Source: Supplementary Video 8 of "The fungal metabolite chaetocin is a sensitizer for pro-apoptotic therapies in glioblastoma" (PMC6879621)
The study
The authors work with human glioblastoma cell lines and test the fungal metabolite chaetocin, an unselective histone methyltransferase inhibitor, alone and together with agents that act on the extrinsic or intrinsic apoptosis pathway (TRAIL, FasL, BH3 mimetics). They use viability assays and live imaging.

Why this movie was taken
It is the combined-treatment film in a set of four (control, chaetocin, FasL, both). U87MG cells on a plate received chaetocin (100 nM) and FasL (200 ng/ml), a death receptor ligand, at the same time. Filming began right after the drugs were added, on an inverted microscope with a 10x air objective at 37 °C and 5% CO2. It is a single greyscale transmitted-light view, with no fluorescent marker. Frames are stated to be 5 min apart for 10 h, but the file has 288 frames, which at 5 min would be about 24 h, so the total time is uncertain. No clock or scale bar is visible in the frames seen.

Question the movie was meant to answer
How do the shape, attachment and survival of U87MG cells behave over time under the two agents together?

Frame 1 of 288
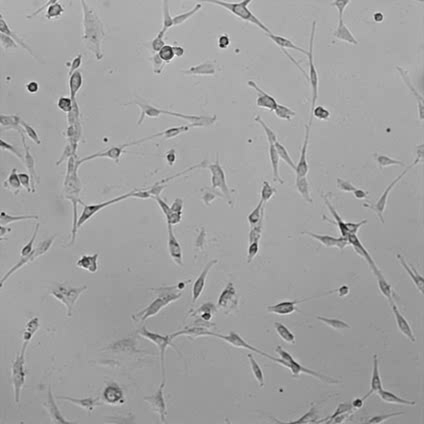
These are U87MG glioblastoma cells, mesenchymal-like tumour cells that hold the plate through integrin adhesions and keep their long shape with actomyosin tension and microtubule-filled processes. At this starting point most are alive and adherent: spindle and bipolar bodies send out thin processes, and many line up end to end or lie on one another in chains, as this line tends to do at low density. A few rounded, dark, refractile cells sit among them; some may be in mitosis and others already dying or loosely attached, and one still image cannot separate these. Because filming began just after drug addition, they are probably the culture's baseline rather than a response.

The experiment probes how the cells' death machinery is restrained. In other work, FasL clusters Fas, which recruits FADD and caspase-8; in many tumour cells this signal kills only if it is amplified through Bid and mitochondria, and inhibitors such as c-FLIP and XIAP can block it. Chaetocin, by inhibiting histone methyltransferases and raising oxidative stress, could shift that balance. Without a caspase marker, death must be read from shape: process retraction, rounding, blebbing, detachment and lasting loss of movement. Synergy can be judged only against the single-agent films.

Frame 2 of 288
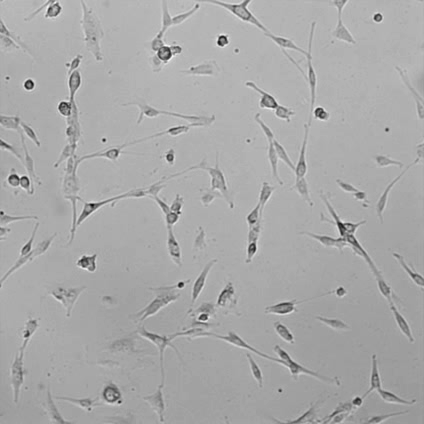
Most of the U87MG cells keep their adhesions and long processes, and the chains linking them stay intact, so the population shows no general response over this one interval (about 5 min if the stated spacing is right). Even the most contracted cells change little. Two touching cells near the left edge were already rounded at the start, with small scraps of membrane or retraction fibres around them; they now part slightly and look smoother, and one keeps a short tail on the plate, while the spindle cell beside them stays spread. Some of the added sharpness comes from the darker first frame. A close pair of compact cells like this could be sisters shortly after division, or two neighbours drawing in together; without chromosomes, blebs or a later fate these cannot be told apart.

Fas can assemble its death complex within minutes in other cells, but visible apoptosis usually takes much longer, and chaetocin's chromatin effects should be slower still. Rounded cells already present this early are therefore more likely background turnover than a combined drug effect.

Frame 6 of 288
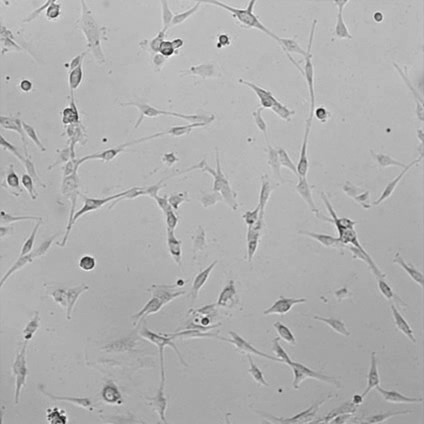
The population is still mostly adherent and remodelling, but one cell now enters what looks like apoptosis. A flattened, elongated cell near the lower left corner stays spread at first, then draws into a dense body and, one frame later, breaks into a cluster of dark blebs. Such abrupt contraction is typical of caspase-activated ROCK1 driving actomyosin and tearing membrane from cortex. FasL could have triggered it in a sensitive cell, but at roughly 25 min by the stated spacing, one death may equally be background.

The rounded pair at the left edge separates, elongates and regrows processes, so its rounding was not the start of death; the cells are probably daughters respreading after division, with cytokinesis itself unseen. A small star-shaped cell in the centre-left also flattens, showing that adhesion assembly still works. By contrast, a lobed cell left of centre rounds into a smooth sphere, which could be mitosis or early death, and the rounded cell on the left chain remains lumpy, possibly blebbing.

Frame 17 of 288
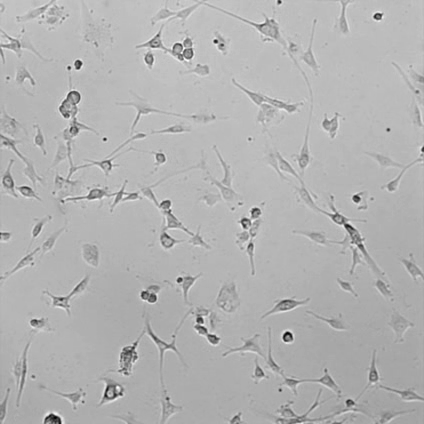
The U87MG population is now pulled both ways: more cells are losing adhesion, while others still rebuild it. In the left chain, the bipolar cell above the lumpy one retracts its processes, rounds into a smooth sphere and ends up against its neighbour; the small cell above it shrinks to a dense body. Rounded cells also replace spread ones in the central chain, and a very flat cell in the lower left-centre abruptly collapses into a crumpled, granular mass. Actomyosin contraction overcoming failing adhesions would explain this, probably driven by caspases in the condensing cells, although the smooth spheres could be mitotic.

The sphere left of centre respreads as a single flat cell, so it was not dying and shows no division. Rounded cells at the upper left and beside the right chain also flatten, so rounding alone does not mean death. At roughly 80 min by the stated spacing, Fas signalling is plausible, but chaetocin's contribution cannot be separated here.

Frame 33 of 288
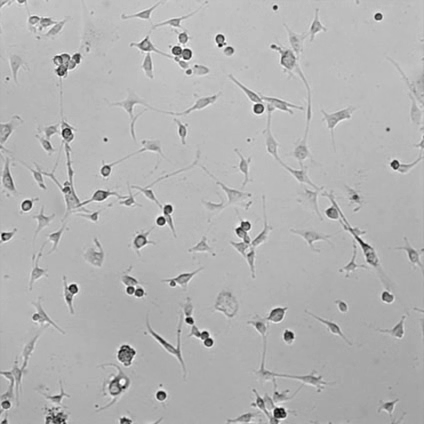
Rounding now more often ends in a lasting dense sphere, so apoptosis is probably gaining ground, although many U87MG cells remain spread. Below the left chain's centre-field neighbours, two lumpy cells in the lower centre shrink into dark spheres within about three frames and never respread; a second pair forms in the central chain, and a flat cell beneath the upper-centre spindles also rounds for good. Near the right edge, a cell blebs before condensing. Persistence for 40 to 65 min by the stated spacing, with shrinkage, favours caspase-driven contraction over mitosis, though nothing here reports caspase activity.

The crumpled lower-left mass compacts into a lobed ball, while its neighbour's clear vacuole persists, suggesting membrane or osmotic stress. The long upper process is held until late, then retracts quickly, as expected when a tensed adhesion fails. Yet the right-centre rounded pair gives way to a star-shaped spread cell, and the left-centre respread cell polarises, so some cells still resist. Whether chaetocin has lowered the threshold for FasL remains untestable here.

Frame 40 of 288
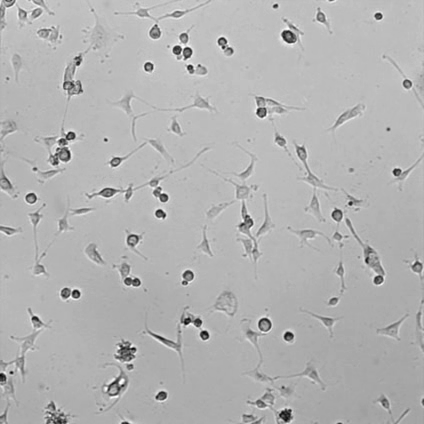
Adhesion is now failing in cells under tension, and single-cell losses are breaking up the chains. In the left chain, the lower anchoring end lets go within about two frames; its cells recoil upward into a cluster of rounded bodies, while the spindle cell they had been attached to stays spread. Such fast recoil suggests stored actomyosin tension released by failing adhesions, and so need not mean that every clustered cell is dying. The upper-right cell likewise loses its long process and contracts into a large dark sphere.

Isolated spindle cells also round, one beneath the upper-centre group and one in the lower centre, the latter acquiring a small bleb-like body. The lobed lower-left ball breaks into granular blebs, strengthening the case for apoptosis there. A large, smooth sphere right of the lower centre could still be mitotic.

Yet an elongated cell emerges from the upper-left rounded cluster, and many spindles persist. FasL sensitivity is therefore probably uneven; chaetocin's share remains unresolved.

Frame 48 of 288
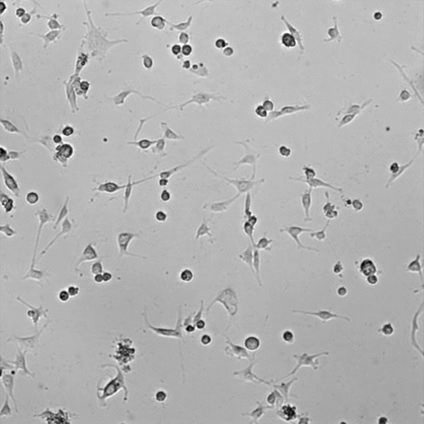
Dismantling now concentrates in the right-hand chain, where several linked U87MG cells lose adhesion one after another. Its top spindle cell lets go within about one frame and stays a lobed sphere. The large cell further along shortens its long process over several frames before balling up, so its adhesions probably yield stepwise under actomyosin pull. Late on, another chain cell abruptly becomes dark and lumpy, and the tailed sphere below it breaks into blebs, which favours apoptosis. Losing neighbours could weaken mechanical support, but shared timing alone does not prove that death spreads between cells. Nearby, an isolated spread cell also contracts to a small spiky sphere.

Recovery continues elsewhere: a rounded cell left of centre flattens, and a contracted cell in the upper left chain elongates again. The vacuolated lower-left cell becomes angular as its clear space shrinks, so its membrane or osmotic stress was not immediately lethal. The large smooth sphere persists undivided, its fate still open.

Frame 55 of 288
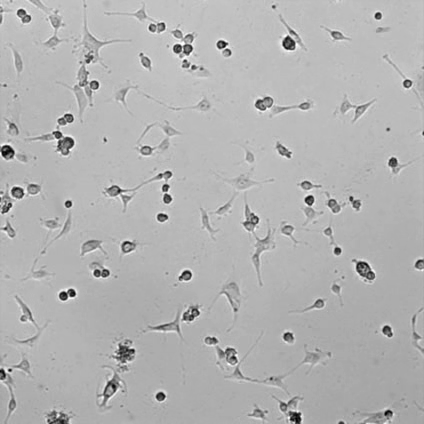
Both cell outcomes are now visible side by side: some U87MG cells collapse while others apparently still divide. At the left, a tapered spindle cell shrinks within one frame to a small dense body and stays that way, while the neighbour beside it keeps its long process. Such abrupt, lasting volume loss favours caspase-driven contraction over mitosis. In the central chain the end cell draws its long process in over several frames, then balls up lumpily, and the cells around the lower-centre dark pair merge into a blebbing cluster.

The large smooth sphere in the lower centre, long undecided, gives way to two touching bodies at the end, and a rounded cell in the upper centre also becomes a similar pair. These are probably divisions, though lobing before death is possible.

In the left cluster, a large sphere blebs and then looks smoother again, so blebbing alone does not mark its end. FasL is probably reaching cells with uneven apoptotic thresholds; chaetocin's share remains unresolved.

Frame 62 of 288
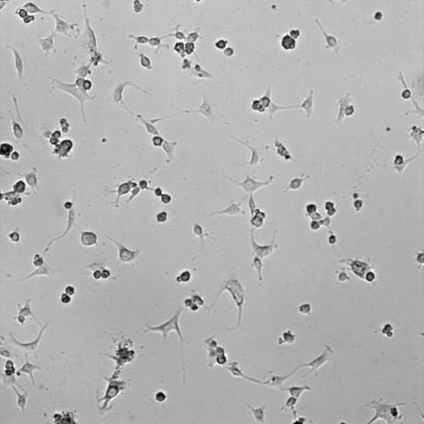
Death and recovery continue together, and the upper-centre rounded pair now flattens into two spread cells with short processes. This supports the earlier reading of division, so at least some U87MG cells probably complete mitosis and rebuild adhesions under both agents. The lower-centre candidates show no such respreading.

Elsewhere, attachment fails quickly. The spindle cell beside the large dark sphere at upper right loses its long process within one frame and stays round. Near the left edge, a spread cell is drawn toward its trailing process within about two frames, rounds and becomes lobed, as if contractile tension pulled it onto its last anchorage before blebbing. A flat cell beside the dark sphere there also shrinks to a small dense body. In the central chain, the bridging process shortens more gradually, pulling its rounded end cell inward.

Below, one flat cell rounds smoothly while its rounded neighbour respreads. Shared drug exposure therefore does not synchronise fate, probably reflecting differing apoptotic thresholds or cell-cycle states.

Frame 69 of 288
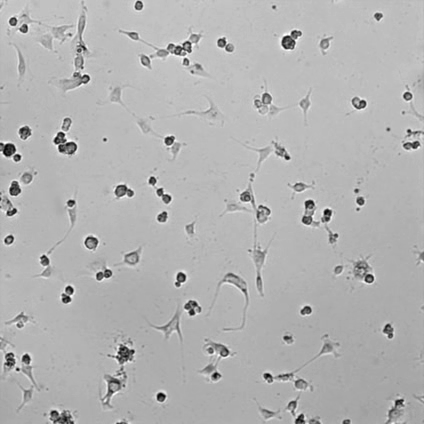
More U87MG cells now lose their hold, by both abrupt collapse and slow withdrawal. At the left, a bipolar cell keeps its long process at first, then within one frame becomes a blebbing sphere that stays lobed, which favours caspase-driven actomyosin contraction. Farther down, a small spread cell rounds gradually into a pale, smooth sphere, so its fate is less certain. Left of centre, a large cell draws in its processes over several frames as the spindle cell beside it shrinks to a small body, suggesting adhesions yielding stepwise.

Tension also shows in the lower chain: its left end releases late, is pulled toward its neighbours and ends rounded. In the central chain, a star-shaped cell rounds while linked cells become drawn out.

Yet two spread cells emerge from the lower-centre cluster, joined by thin strands. At least one may be a daughter of the large sphere, which strengthens the case for division there, although a flat neighbour was already attached to that sphere. The shrunken body beside them carries a thin, clear bubble, perhaps an early sign of membrane failure. The arched cell nearby lengthens its process, so cytoskeletal function persists in survivors. Contraction is spreading, but unevenly; chaetocin's contribution remains unresolved.

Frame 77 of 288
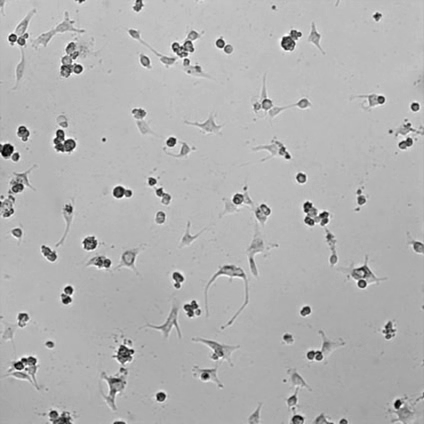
Apoptosis-like collapse gains more U87MG cells. In the upper-left chain, the long spindle cells and the flat cell at their lower end round into a tight cluster within about three to four frames. Left of centre, a large sphere stays mostly smooth, then abruptly blebs and remains knobbly; this favours caspase-driven cortical contraction over mitosis, without proving it. Near the lower left edge, a spread cell likewise contracts and stays lobed.

Anchorage shapes how cells fail: an upper left-centre cell holds its processes until late, then recoils onto its partner and becomes lobed. In the lower chain, the lumpy cells are pulled toward their spread neighbour as two dark balls, probably because that neighbour still generates tension.

Yet the granular right-hand cell spreads into a star and no longer looks committed to death, while the upper-centre migrating cell withdraws its tail and later extends new processes. Survivors therefore keep actin and adhesion turnover; chaetocin's share remains unresolved.

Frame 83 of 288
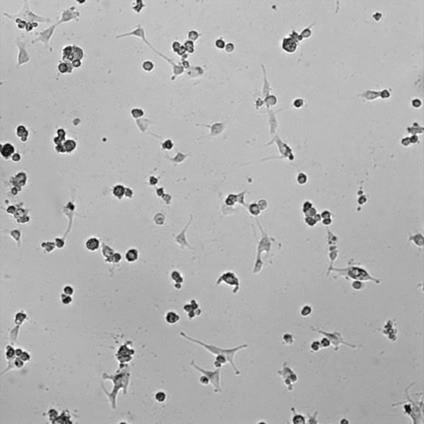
Loss of anchorage is now taking even well-spread, isolated U87MG cells. In the lower centre-left, a three-armed cell draws into a tapered body and then a dark, compact one within about two frames, and it does not respread. The arched cell holds both long processes until late, then loses them one after the other within two frames and recoils into a dense body. This sequence fits actomyosin tension overcoming the last adhesions, probably under caspase drive. The flat cell left of centre instead narrows over several frames before rounding smoothly, so mitosis remains possible there. Linked cells also round in the upper centre and right of centre, and a lower-right pair collapses into a lobed cluster.

The knobbly sphere left of centre becomes smoother again, so its blebbing was weaker evidence for death than I suggested. The star-shaped right-hand cell and a lower-centre cell lengthen their processes, showing that resistance persists; chaetocin's share stays unresolved.

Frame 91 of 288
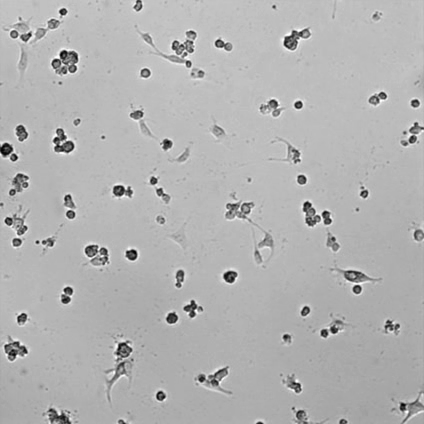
Loss of anchorage now removes several of the remaining long U87MG cells, mostly by late, rapid collapse. The linked spindle cells in the upper centre-right stay spread for most of the interval, then within about two frames pull into a cluster of rounded bodies. The large branched cell in the lower centre likewise keeps its long process until late, then recoils onto its neighbour. Actomyosin tension probably overcomes weakened adhesions here, with caspase activity a plausible but unmeasured cause.

At the left, a thin process still carries force: it shortens and reels a rounded cell up to its partner. Near the lower left edge, a spread cell moves onto the cluster below and contracts into it.

Other cells retain adhesion. The star-shaped right-hand cell stays spread as a spindle after its chain neighbour rounds away, and a left-of-centre cell flattens until barely contrasted, probably by spreading, although loss of cell contents could also pale it. Chaetocin's share remains unresolved.

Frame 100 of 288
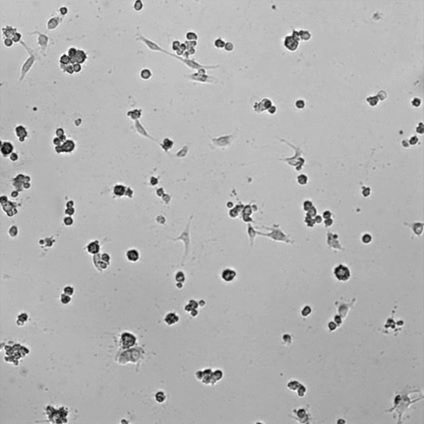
Resistance in surviving U87MG cells now looks temporary for some: the large right-hand spindle cell, which had outlasted its chain neighbour, stays spread at first, then loses both processes over about two to three frames and becomes a sphere with a knobbly rim. Contraction has overcome its adhesions, probably with caspase input, but its fate is open because such surfaces have smoothed before. The loose round cell beneath it drifts away.

In the lower centre, the cluster keeps its trailing process until late, then rounds completely. The three-armed cell at lower left retracts just as late but remains broad and pale. The star-shaped upper-left cell collapses into a blebby body. In a contracted pair at the upper right, one dark body pales within about two frames and swells a clear, thin-walled balloon, as expected if water enters through a failing membrane after apoptosis (secondary necrosis), though no dye confirms leakage.

The nearly invisible left-of-centre cell regains contrast and grows long processes, so its pallor came from spreading, not loss of contents. Below the central cluster, a branched cell reorients and extends, while a rounded upper-centre cell respreads. Adhesion turnover therefore persists in a shrinking minority; chaetocin's share remains unresolved.

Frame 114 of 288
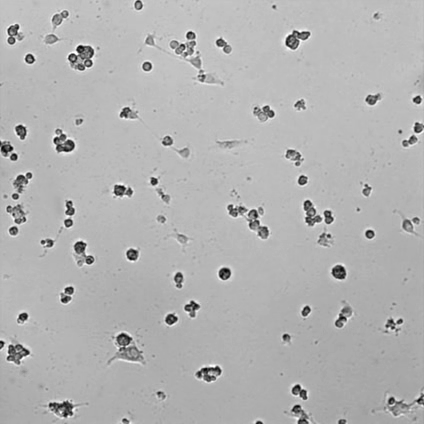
Apoptosis-like collapse keeps thinning the U87MG survivors, and another dead-looking cell now probably loses membrane integrity. In the lower left-centre, a dark sphere turns pale and granular within about three frames and never respreads, as expected if its plasma membrane leaks during secondary necrosis. The ballooned body at the upper right keeps its clear, thin-walled swelling for most of the interval.

Well-spread cells still fail fast: the upper-left spindle and the right-of-centre branched cell each contract within two to five frames, the latter staying lobed. Below the central cluster, the cell that had recently extended loses its arms more slowly and ends round, so its recovery was temporary. Left of centre, a spindle cell slides onto the dark cluster behind it, its long process thinning to a tether.

Yet the broad lower-left cell re-forms pointed arms, the flat centre cell becomes a spindle, and the right-edge cell elongates. These cells still build adhesions, so resistance persists; chaetocin's share remains unresolved.

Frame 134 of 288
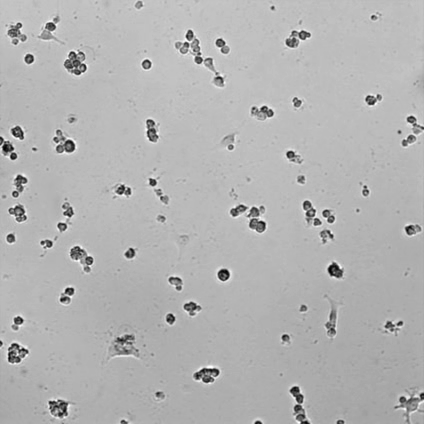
Resistance keeps eroding, and some dying U87MG cells now seem to move from contraction to membrane failure. At lower left, the dark sphere on the broad cell breaks down within a few frames into granular material beside a faint, clear balloon; a similar balloon appears on the upper-left cluster. These suggest water entry through damaged membrane, probably secondary necrosis, though no dye tests leakage. The broad cell beneath stays attached but blurs into the debris, so its own fate is unclear.

Two cells left of centre, joined by a thin process, are reeled together into one lobed column, so contractility outlasts spreading. The right-edge cell's resistance was temporary: it rounds within two to three frames of last being seen spread. The centre spindle shortens but stays flat.

Contraction is still reversible in some cells: the lower-right elongated cell draws in, then re-extends, and the lower-right corner cell swaps its long process for a star shape. Even the dark, blebbed cluster in the lower left corner puts out a long, thin process and holds it for most of the interval, then pulls it in, so at least one cell in that apparently dead mass probably has working actin. Chaetocin's share remains unresolved.

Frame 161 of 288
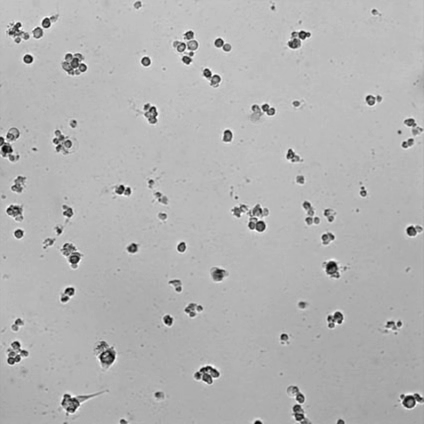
The last spread U87MG cells are now giving way, leaving almost no normally spread cell. The centre spindle and the faint cell left of centre become spheres within about two to three frames of each other. The lower-right elongated cell first lengthens its process, then contracts within about four frames, and the star-shaped corner cell also balls up. Their adhesion turnover was evidently only delaying collapse, probably because death signalling finally exceeded their resistance, though rounding alone does not prove commitment.

The broad lower-left cell proves distinct from the debris on it: it stays anchored, tapers, then rounds late with that material still attached. Clear balloons around shrunken bodies at the left suggest secondary necrosis is spreading, while the large, smooth central sphere becomes irregular with a pale collar.

One exception stands out: the lower-left corner cluster regrows its long process after withdrawing it, and this time keeps it. The left-of-centre column also extends thin processes, but largely withdraws them. At the same frame of the FasL-only film, roughly twenty cells are still spread, and with chaetocin alone most are, so chaetocin probably removes much of the resistance that lets cells withstand FasL.

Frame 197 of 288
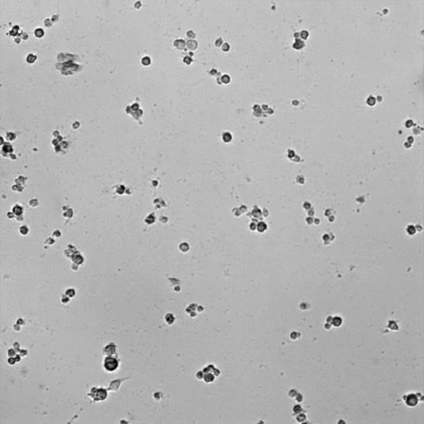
With nearly every U87MG cell already contracted, the population now shifts from collapse to loss of the remains from the plate. The large right-of-centre sphere starts to blur, slides off its footprint over about five frames, then is gone by the next one, leaving specks of membrane where it had been held. The collared central sphere wobbles for longer before floating away late on. The upper-left cluster smears but stays in place, probably swaying on a last tether. Their integrin anchorage has evidently failed, though detachment alone does not prove death.

Clear balloons around shrunken bodies at the left disappear, probably by rupture or collapse, in keeping with secondary necrosis. The broad lower-left cell completes its rounding into a dark sphere and does not respread.

The corner-cluster exception persists: its process gains a tapered cell body, and the cluster shifts along that direction, leaving a dotted trail. This cell probably still generates traction and pulls its rounded neighbours, so death is not yet universal even when both agents act together.

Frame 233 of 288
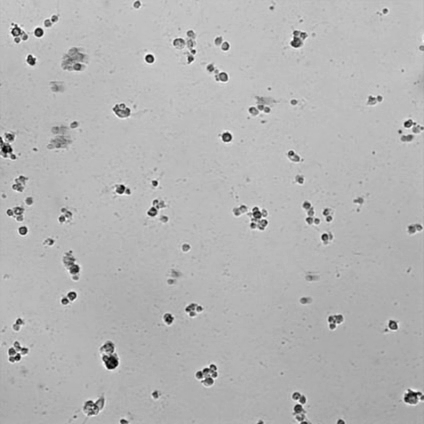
The last intact-looking U87MG spheres are now breaking up, so rounding that had left their fate open probably was apoptosis in many of them. The dark spheres in the left-edge cluster, the central chain and the lower right turn at different times into groups of small bodies. Late in the interval, two near the right edge become paler and smaller. The broad lower-left cell stays round at first, then becomes dark and lobed. This suggests caspase-driven blebbing and fragmentation, with paling possibly marking leakage, though neither is measured. The left cluster's anchorage also loosens as it repeatedly blurs and reappears, probably swaying on tethers.

The corner-cluster cell repeatedly extends and withdraws its process, while the cluster shifts back toward its dotted trail. It is not the only exception: the upper-left-centre cluster moves, reshapes and extends a long thin process, then withdraws it. These rare cells probably retain ATP and working actin, but neither re-establishes a stable spread shape.

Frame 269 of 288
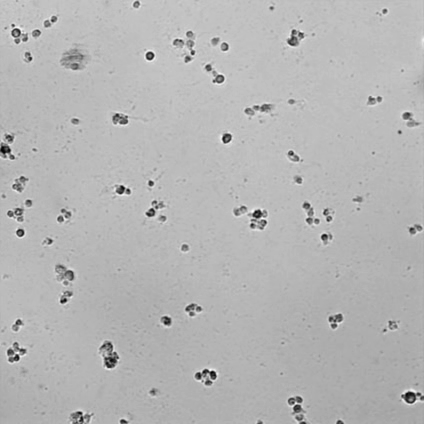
The U87MG remains continue to break down and shed, while very few cells still act alive. The swaying left cluster persists for about the first third of the interval, then disappears between views, leaving one small body and scattered debris, so its last tethers have probably failed. Several smaller blurred bodies also leave, and the right-edge cluster loses members.

Apoptotic bodies are still forming: the dark sphere near the right edge stays compact until late, then abruptly becomes a pale, granular patch. Two dark cells in the upper left also pale, and the lower-left pair turns lobed. Loss of membrane integrity would explain the paling, though leakage is not measured. The lumpy lower-right cell instead becomes a smoother sphere, so shape alone does not fix its stage.

The upper-left-centre cluster elongates, compacts and again bears a long thin process, and the corner cluster moves toward the field edge with its process still active until late. Both probably retain working actin, but neither respreads.

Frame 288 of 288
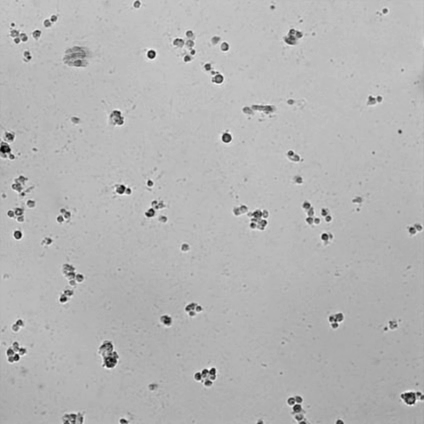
The U87MG culture ends with almost no cell still behaving as alive, and the late survivors are failing. The upper-left-centre cluster holds its long process at first, then loses it within about three frames and compacts into a lobed ball without re-extending it, so its actin-driven activity was probably only delaying collapse. The corner cluster sits farther over the field edge with no clear process, leaving its state unknown.

Remaining spheres still fragment at their own times. Left of centre, a large sphere pales, then becomes small bodies within about three frames; one in the upper left shrinks and pales, and the central chain's dark sphere breaks up only at the end. This fits late apoptosis with probable membrane leakage. The lower-right sphere turns lumpy again, so its smoothing was not recovery. The right-edge pair detaches early.

A few smooth spheres persist, their viability unknown. Shared exposure thus ended in near-complete, unsynchronised loss of spread cells. In the companion films, the untreated and chaetocin-only cultures end mostly spread and linked, while FasL alone leaves about fifteen spread cells among many blebbed remains. FasL therefore kills on its own, and adding chaetocin probably removes most of the cells that would have resisted it, although each condition is a single field.

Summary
U87MG cells hold the plate through integrin adhesions loaded by actomyosin tension. FasL is known to activate caspase-8 through Fas, often with mitochondrial amplification, and chaetocin may lower resistance to that signal. Times assume 5 min per frame, giving about 24 h rather than the stated 10 h. Two things favour this: untreated cells in this set change shape per frame at about the same rate as untreated cells in the paper's 24 h, 5 min set, and one cell here stays round for about 12 frames (1 h) before dividing.

At frame 1, most cells are spread and chained. Apoptosis-like collapse is first seen by frame 6 (25 min), possibly as background. By frame 40 (3.3 h), chains recoil and dense spheres accumulate, and by frame 77 (6.3 h), blebbing clusters are common. Cells shed adhesions singly, often within one to three frames, while others respread and at least one divides. By frame 134 (11 h), few spread cells remain, and by frame 161 (13 h), almost none. Remains then fragment, pale and detach. By frame 288 (about 24 h), only shrunken bodies, clusters and a few smooth spheres are left. The sequence fits apoptosis followed by secondary necrosis, though no marker measured either.

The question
The movie clearly answers what happens to shape and attachment: U87MG cells under both agents progressively retract, round, bleb and lose nearly all spreading, without synchrony (frames 1, 40, 77, 134, 161). Detachment follows later and is incomplete, since many remains still cling to the plate at frame 288.

Survival is answered only partly. Lasting shrinkage and fragmentation (frames 197–288) make widespread death very likely, but some spheres have unknown viability, and detached cells cannot be followed.

The companion films add what this one cannot. Untreated and chaetocin-only cells stay mostly spread and linked to frame 288. FasL alone already causes blebbing and clusters by frame 40, but by eye keeps roughly twenty spread cells at frame 161 and about fifteen at frame 288, against almost none here. Chaetocin therefore probably sensitises the cells that resist FasL. With one field per condition and one dose, this cannot show formal synergy, and no film tests caspase dependence or mechanism.

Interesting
First, rounding, and sometimes blebbing, was reversible: rounded cells respread (frames 6–100), and knobbly spheres smoothed (frames 55, 83). Commitment may therefore come later than contraction, with thresholds varying between cells. In other work, caspase cleavage of ROCK1 is needed for forceful apoptotic contraction and blebbing (PMC8087448), but rounding can also be mitotic. I am confident of the respreading, but not that those cells had active caspases. A caspase-8/caspase-3 reporter with a cell-cycle marker, tracked per cell and with washout, would test this.

Second, clear balloons appeared around shrunken bodies (clearly from frame 96, several by frame 161) and later vanished. They could mark secondary necrosis, perhaps through caspase-3-cleaved gasdermin E (PMC5216131), though other work finds secondary necrosis without it (PMC12697764). Confidence is moderate for membrane failure and low for mechanism. Permeability dye, LDH release, and caspase, RIPK1 or GSDME loss could separate these.

Third, two apparently dead clusters kept extending processes: one in the lower left corner from about frame 117, the other up to about frame 274, when it collapsed. Rare cells may have low Fas or high c-FLIP or XIAP. FasL alone leaves more such survivors, so chaetocin may act on this resistant fraction. Confidence is moderate for living actin activity and low for cause. ATP and actin reporters, with staining of those proteins under FasL with and without chaetocin, would help.

